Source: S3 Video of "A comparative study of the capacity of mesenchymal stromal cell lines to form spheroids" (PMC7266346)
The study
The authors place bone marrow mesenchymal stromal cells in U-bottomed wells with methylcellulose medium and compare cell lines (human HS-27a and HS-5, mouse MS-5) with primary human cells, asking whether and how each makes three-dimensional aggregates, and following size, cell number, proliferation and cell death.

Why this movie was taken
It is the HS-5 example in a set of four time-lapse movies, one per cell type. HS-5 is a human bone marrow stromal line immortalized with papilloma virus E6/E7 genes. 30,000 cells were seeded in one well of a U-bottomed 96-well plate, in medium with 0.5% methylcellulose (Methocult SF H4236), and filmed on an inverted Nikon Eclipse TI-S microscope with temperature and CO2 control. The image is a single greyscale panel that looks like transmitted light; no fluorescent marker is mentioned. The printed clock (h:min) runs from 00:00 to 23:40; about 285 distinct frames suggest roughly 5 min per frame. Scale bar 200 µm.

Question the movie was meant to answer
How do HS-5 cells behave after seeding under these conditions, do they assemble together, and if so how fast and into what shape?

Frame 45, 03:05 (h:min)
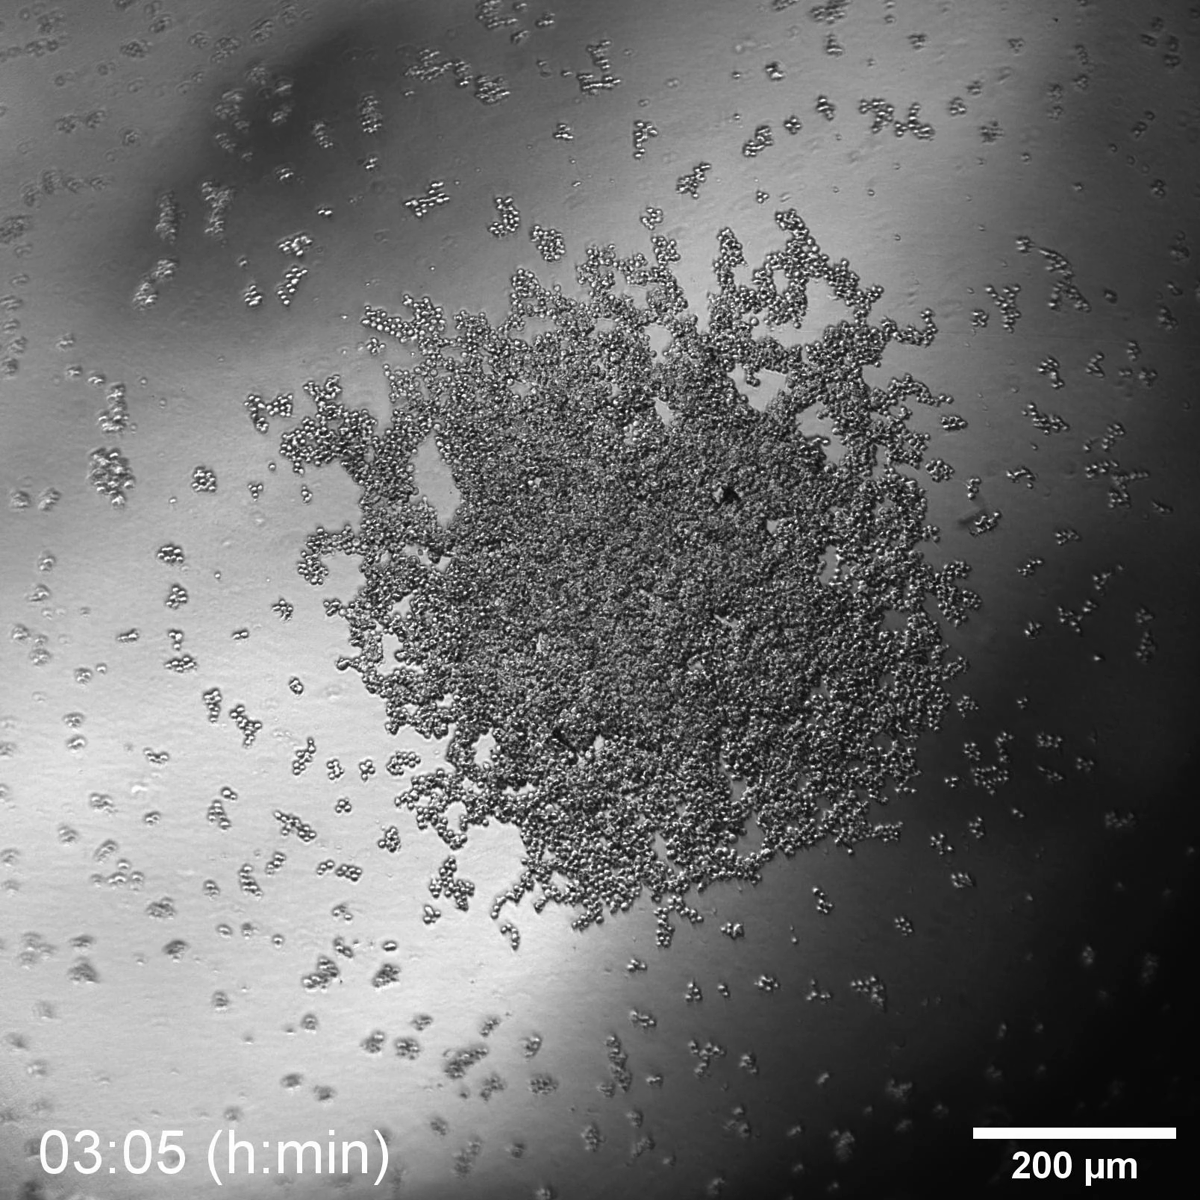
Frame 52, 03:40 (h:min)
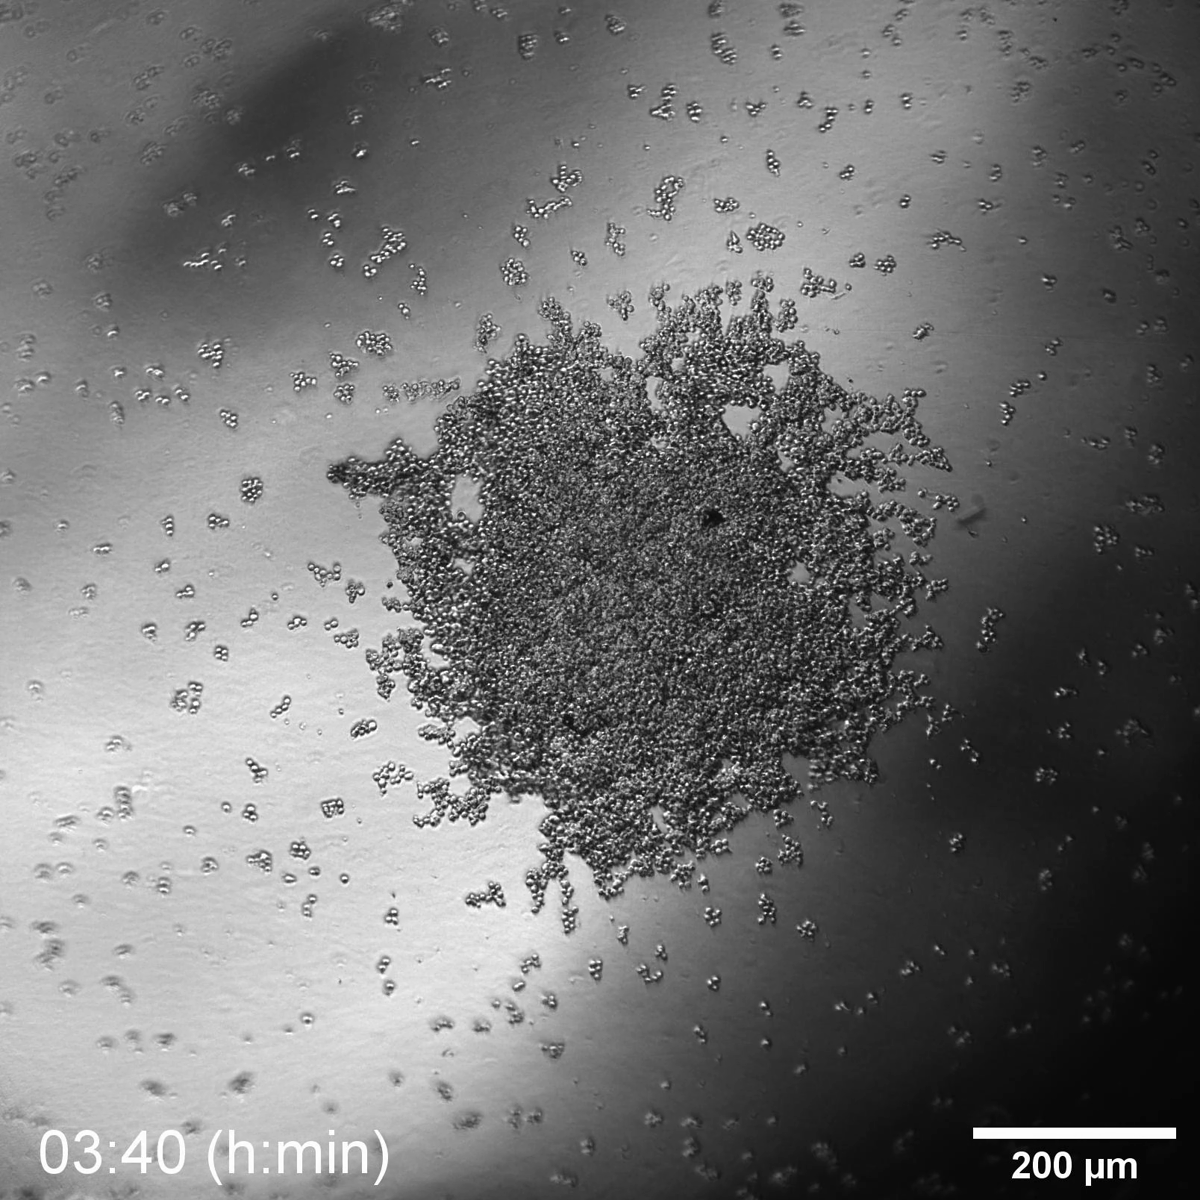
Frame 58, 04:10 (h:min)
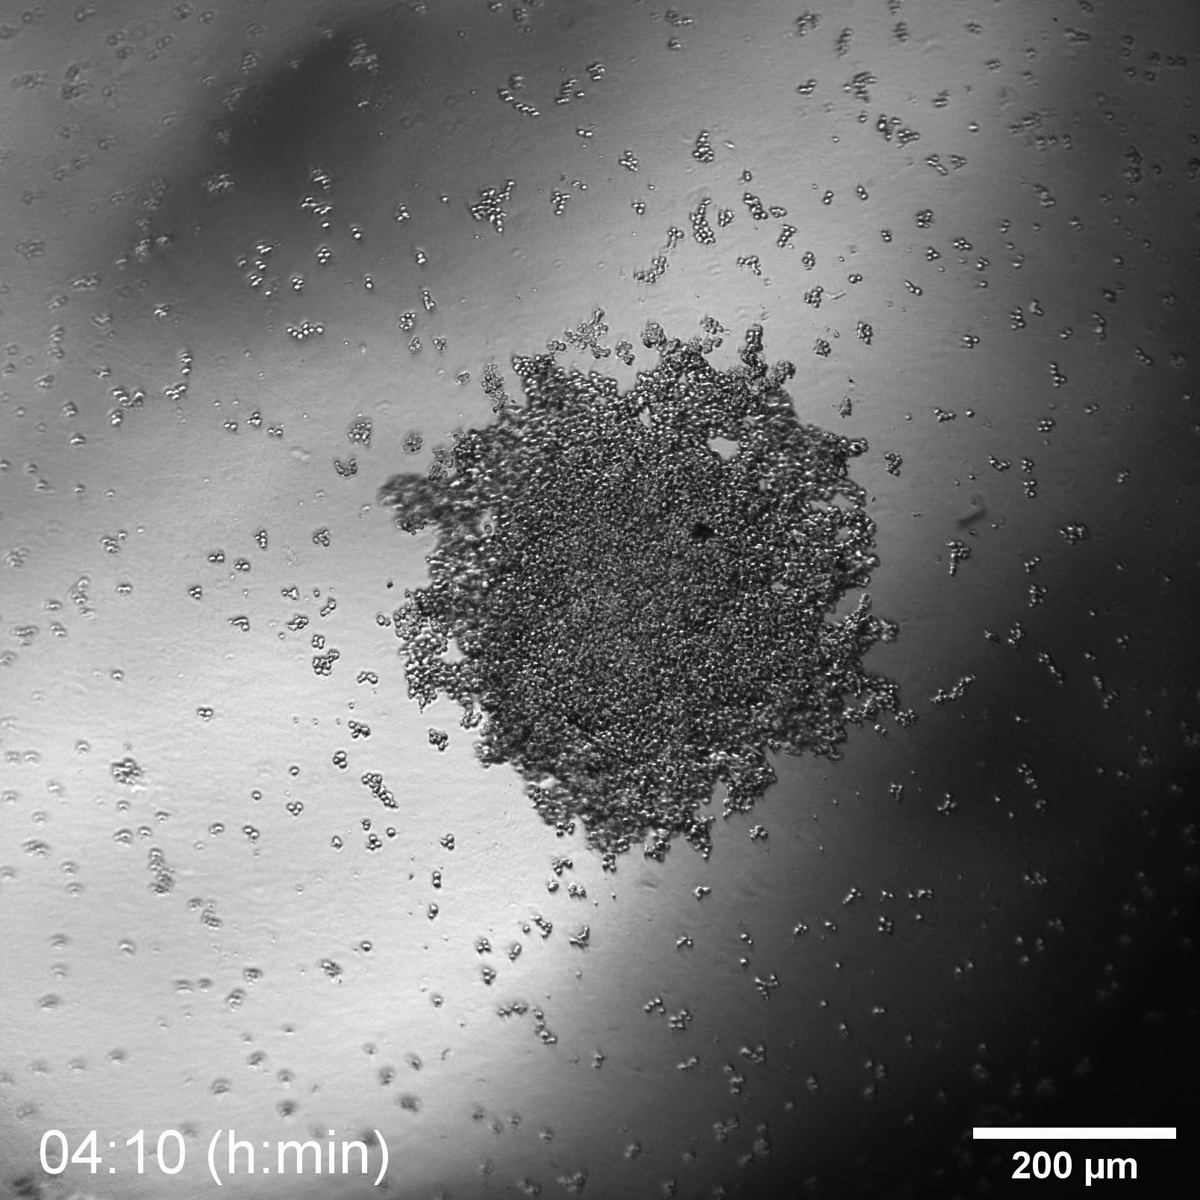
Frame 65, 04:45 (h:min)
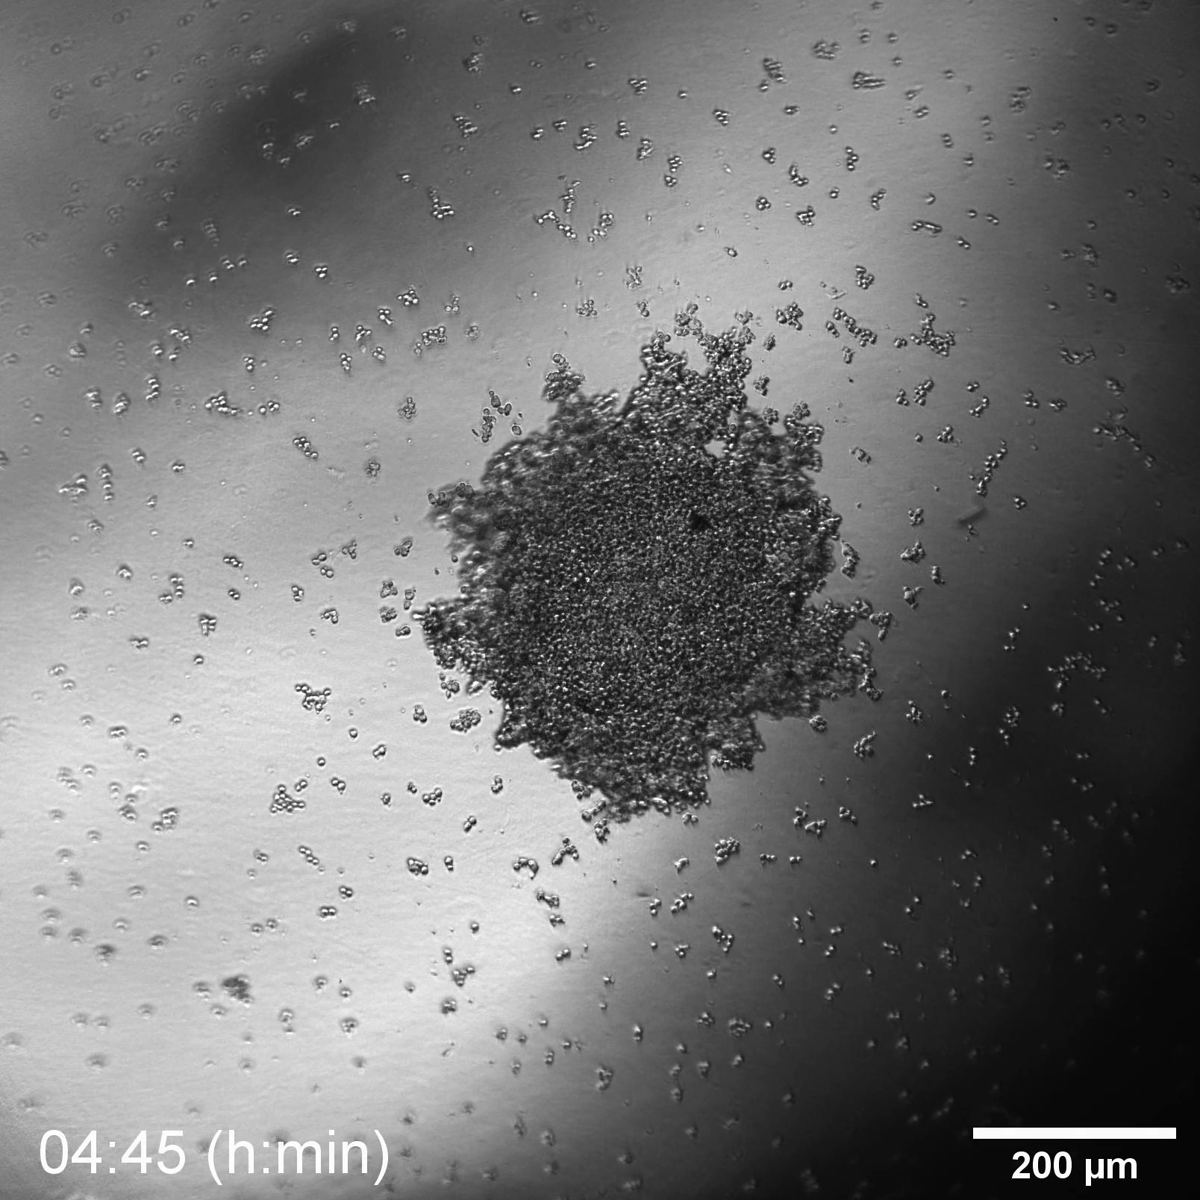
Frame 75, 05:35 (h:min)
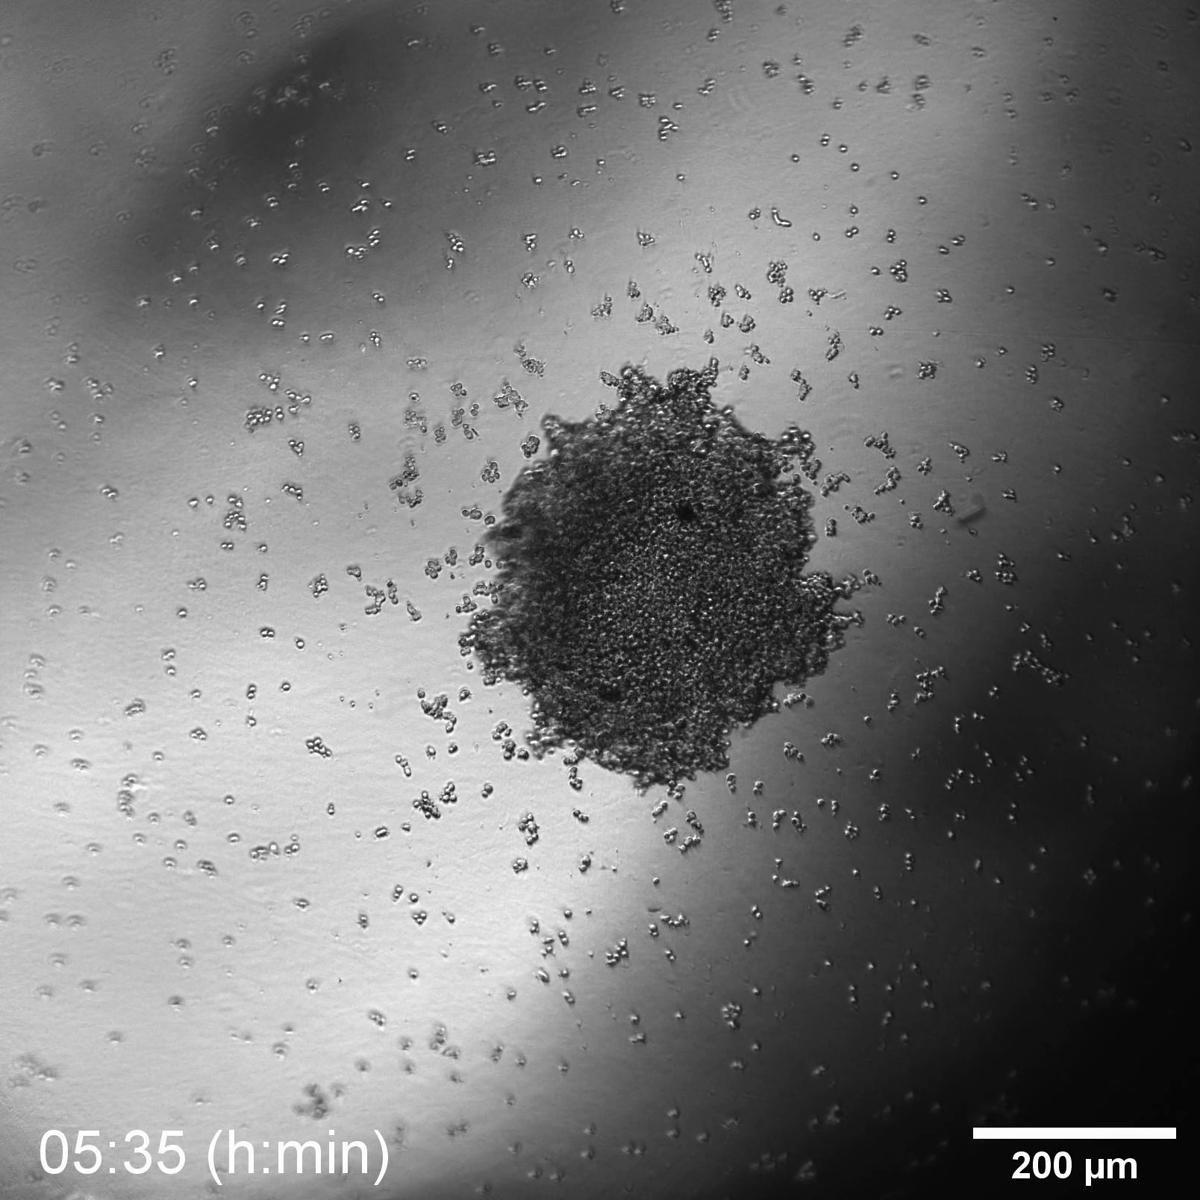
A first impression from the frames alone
Cell sheet appears to peel up and fold over from one flank, leaving a dense crescent. Frames: the upper left lobe narrows into a dark bar by 03:40, blurs from its tip, and the blur spreads along that flank by 04:10-04:45 while nearby floor cells and the raft interior stay sharp. A dark crescent then lies along the left side at 05:20-06:45 and spreads across the mass. Inference: part of the thickening happens by a coherent margin lifting and rolling inward, rather than by cells stacking evenly from the centre. That would mean the raft carries in-plane tension or buckles like a sheet, and cells from the outer rim could end up on top. One-sided initiation suggests a local trigger, such as a thin lobe with a pore or weaker floor contact. Depth is inferred only from focus.

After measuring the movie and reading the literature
Cell raft shrinks flat while one edge lifts
In one well, a loose raft of bone marrow stromal cells shrank almost evenly into a ball while its left edge went out of focus as if lifting off the floor; folding over was not shown.

HS-5 cells settle into a holey raft that shrinks into a ball. The first reader saw one edge lift and fold over. In this one well the visible sequence is real. The upper-left lobe is sharp at frames 48-50, narrows to a bar, blurs from its tip, and the blur spreads down the left side. Between frames 48 and 56, two of eight rim sectors lose 31-38% of their sharpness and the other six 1-12%; by frame 66 all eight have lost some, the upper left most. A band 70-100 px inside the left edge then darkens more than its counterparts, though the outer 10-70 px does not. The raft centre stays sharp. The lobe loses focus while moving inward, the reverse of what a higher wall would give, so lifting is likely. It is not certain: height is read from focus, and the measured sharpness of loose cells nearby also fell, despite their looking sharp by eye.

Folding is where the evidence turns. If the margin folded over, it should overtake the cells inside it. Between frames 50 and 80 the left edge shrank to 0.61 of its radius and the tracked cells inside it to 0.56-0.60, so there was no net overtaking; nor was there any during the blur itself. Near the centre the layer contracts almost uniformly. A brief excess around frames 65-71 leaves room for a little overriding or for clumps sliding down the wall. Most thickening therefore goes with in-plane contraction. The cause of the lift, the tension and the fate of rim cells are untested.

None of the three other wells repeats the one-sided event. Primary cells blur on several sides. HS-27a shows a dark patch and a rounding lobe. MS-5 forms a sharp dark rim that closes over a bright window: from frame 60 to 80 floor and outline shrink to 0.58 and 0.60 of their area, the window to 0.22. The rim advances relative to the floor layer there, by covering it or by thickening. One well per type supports no cell-type claim.

The paper reports HS-5 rounding in about 10 h and an MS-5 disk contracting into a sphere; Figs 1-3 do not cover these hours, and S1 Fig was not opened. Edge curling of detached tumour sheets into spheroids is known. Only the setting is new. Z-stacks with labelled rim cells would decide it, starting with MS-5.

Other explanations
A. Uniform contraction and thickening alone. For: affine flow, proportional edge on the left, all 8 sectors eventually less sharp. Against: left-first blur and inner left band. 20%.
B. Loose clumps sliding down the U-shaped wall pile against or over the edge. For: material beyond 300 px moves inward 9-14 px (about 9-14 um) per 5 min, near the 14 px search limit. Against: the blurred lobe stays attached and blurs from its tip. 35%, may combine with lifting.
C. Lobe out of focus because it sits higher on the wall. Against: sharp farther out, blurred moving in. 5%.
D. Drift, refocus or local optical change. For: measured sharpness of loose cells there also fell. Against: core sharpness rises, floor patches mostly still, small cells look sharp. 10%.
E. Lobe rounds up and thickens, as one does in HS-27a. Against: it narrows to a bar first. 25%; needs z information.
Percentages overlap because several can act together.

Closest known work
Nearest opened: PMC5931581 (keyword passages). Dispase-released HCT-116 sheets curl at their edges, all on one side, and curling proceeds to the centre until a closed shape forms within 24 h. Same: margin moving inward over a sheet on the way to a spheroid. Different: grown epithelial sheets, enzymatic release, shaking. What is left as new is only the setting: freshly settled stromal cells in a still U-bottom well, with measured near-uniform contraction and one lifted flank.
PMC6361217 (keyword passages): aggregation, compaction and growth phases from projected area; no folding in passages read.
PMC7787963 (keyword passages): fibroblast aggregation and compaction; no folding in passages read.
PMC3248374 (abstract only): folding and rolling of cell sheets in embryos.
PMC11527855 (abstract only): cell sheets and stromal spheroids on curved wax.

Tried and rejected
First velocity map: few inliers (0.27-0.57) and implausible strain; replaced by forward-backward matching. A longer version returned nothing. Outline areas in a check took in loose clumps and are approximate. First sharpness index: saturated map and falling floor values; checks replaced it, though floor values in a check also vary. A left-side start in every well, pointing to the set-up, was not supported: primary cells blur on N, NW, SW and S within the same 20 min, and MS-5 rims darken without blurring. Background under the aggregate is interpolated, and transmission on the dark right side is least secure.

